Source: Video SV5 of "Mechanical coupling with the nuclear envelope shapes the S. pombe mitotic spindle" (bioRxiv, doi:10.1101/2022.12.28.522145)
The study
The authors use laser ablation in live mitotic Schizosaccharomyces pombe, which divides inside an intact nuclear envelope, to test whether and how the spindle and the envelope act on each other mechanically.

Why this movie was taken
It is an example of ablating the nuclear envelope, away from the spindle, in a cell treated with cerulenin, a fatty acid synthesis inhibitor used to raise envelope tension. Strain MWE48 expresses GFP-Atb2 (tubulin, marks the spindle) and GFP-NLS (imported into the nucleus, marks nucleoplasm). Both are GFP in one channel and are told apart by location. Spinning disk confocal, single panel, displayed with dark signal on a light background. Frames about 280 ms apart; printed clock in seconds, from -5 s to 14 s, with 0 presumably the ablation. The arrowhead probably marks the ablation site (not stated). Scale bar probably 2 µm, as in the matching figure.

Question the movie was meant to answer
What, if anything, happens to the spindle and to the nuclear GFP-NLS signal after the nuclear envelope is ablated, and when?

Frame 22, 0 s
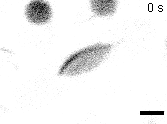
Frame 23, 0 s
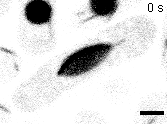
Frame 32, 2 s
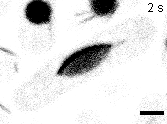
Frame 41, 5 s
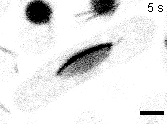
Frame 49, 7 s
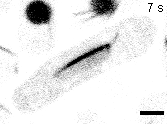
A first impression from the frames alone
Envelope failure is delayed: a quiet phase, a slow leak, then a sudden opening about 5 s after the presumed cut. Seen: up to about 2 s the nucleus fades little more than its neighbours and the bow keeps its depth. A slow loss follows from about 3 s, then GFP-NLS falls steeply and the spindle unbends at about 5 to 6 s. Inference: the pulse may have weakened the membrane or made a sub-resolution pore that grew under tension until it ran open, so the opening would be a rupture rather than the cut itself. A lag that varies with tension would make this cell a membrane-strength assay.

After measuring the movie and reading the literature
Nucleus bursts about five seconds after laser cut
In the one filmed yeast cell whose nuclear wall was nicked by a laser, the nucleus kept its shape for about five seconds, then emptied while its bent spindle straightened, a delay that the authors had already measured across 23 cells and explained as a small hole tearing open.

The movie holds one cell with an envelope cut, so everything measured here is 1 of 1. The decisive tests, an envelope marker, a mock cut and replicates, cannot be run on these movies.

A fission yeast nucleus with a spindle bowed inside a tense envelope was nicked by laser on the side away from the spindle. The reader proposed that the envelope did not open at the cut but failed about 5 s later. The core of that is right. With t = 0.28 x (frame-22), the bow keeps its depth through frame 39, then collapses with a fitted onset of 4.7 s. Nuclear GFP-NLS breaks downward at 4.7-4.9 s and the left cytosol brightens from 4.9 s. In frames 40-46 the cut nucleus loses 42% per second and its neighbours 3-7%, so bleaching and drift cannot explain it. No second gap or flash occurs near 5 s.

Two parts of the description need correcting. First, frames 13-21 are blank, the likely time of the pulses, and across them the cut nucleus loses about half its signal relative to both neighbours. Pre-cut saturation hides most of this. No cytosol brightens, so bleaching by the pulses is the likeliest cause, but an early leak is not excluded. The gap adds up to 2.5 s of uncertainty to the lag. Second, the 'slow leak from about 3 s' coincides with a dimming of both neighbours at frames 31-34, probably a focus shift. Excess loss is clear at frames 34-39, but the nucleus was already fading, so no phase beginning at 3 s is established.

The best explanation, a small wound that runs open under tension, is also the authors'. They describe the delay, fit it in 23 cells, report means of 11+-3 s for leakage and straightening, and propose catastrophic expansion of a small hole. Fig. 3A is this very cell, mirrored. Some of their cells show almost no delay and a few lie off the line, so the lag is common, not universal. Hole growth and the role of tension are inferred, by them and by me. Tense lipid vesicles also rupture after a wait.

What I did not find in print is minor: the step loss, and the exit side. GFP half-rise comes first beside the arrowhead, but onset ties with the lower left and the plume is skewed left. SV1-SV4 contain no envelope cut, so repetition rests on the paper's plots.

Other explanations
1. Full-sized hole at 0 s with slow escape: under 5%. With the authors' D of 11 um2/s a micron-sized hole would empty the nucleus in under a second (inference), and the bow would fall at once.
2. Hole open from the start but masked by re-import until it grows: the authors' own model, a form of the best explanation. The slow excess loss at frames 34-39 fits it.
3. Clock offset or pulse near 5 s: under 3%. The only gap is frames 13-21; an offset within it lengthens the lag.
4. Focus or stage shift: explains the common dimming at frames 31-34, not frames 40-46, when neighbours fall 3-7 %/s.
5. Step loss across the gap: bleaching by the pulses (about 75%), since no cytosol brightens; partial leak then resealing (about 15%); display or focus effect (about 10%). The cytosol is partly clipped at zero (14-19% of pixels in frame 23), so a small leak could be missed.
6. Opening elsewhere than the target, e.g. lower left or left pole: about 20%. The arrowhead side leads at half-rise but ties at onset, and the plume is skewed left.

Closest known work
Nearest: source preprint 10.1101/2022.12.28.522145 (opened; journal version 10.1002/cm.22035 not in the open collection): same cell, same delay, same explanation. Left as new: only the exit map and the gap step, each in one cell.
PMC9040846 (passages read): giant vesicles at constant tension rupture after variable waits (e.g. 15.6 s), more often at higher tension. Same idea of a nanopore that runs open; differs in being protein-free single bilayers without a laser nick.
PMC12871194 (passages read): same group, cerulenin and optical-trap force on the spindle; its ablation passages concern spindles and report no envelope rupture delay.
PMC4813296 (passages read): fatty acid synthase inhibition limits nuclear expansion; no laser rupture in those passages.
PMC4728079 (abstract only): lipin control of envelope expansion; no ablation in the abstract.

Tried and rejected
Raw intensity before the gap was rejected as saturated; I used a clipped-noise (Tobit) mean at two noise gains and compared the partly exposed frames 12 and 22. The measured noise gain in unsaturated frames was mostly 8-12 and rose to 20 late, against the assumed 15 and 25, so corrected values near saturation are rough. Neighbour 1 in frame 23 ran to the fit bound and was not used. Dividing by neighbour 2 gives a rising pre-phase, because the focus shift hit the neighbours harder than the cut cell; the onset moves only 0.2 s. Threshold pole positions were unstable after frame 48 and are not reported. Ring values before the gap include the drawn arrowhead, so baselines start at frame 25 or 30. The -7.0 s stamp in Fig. 3A against -5 s in the movie is unresolved.

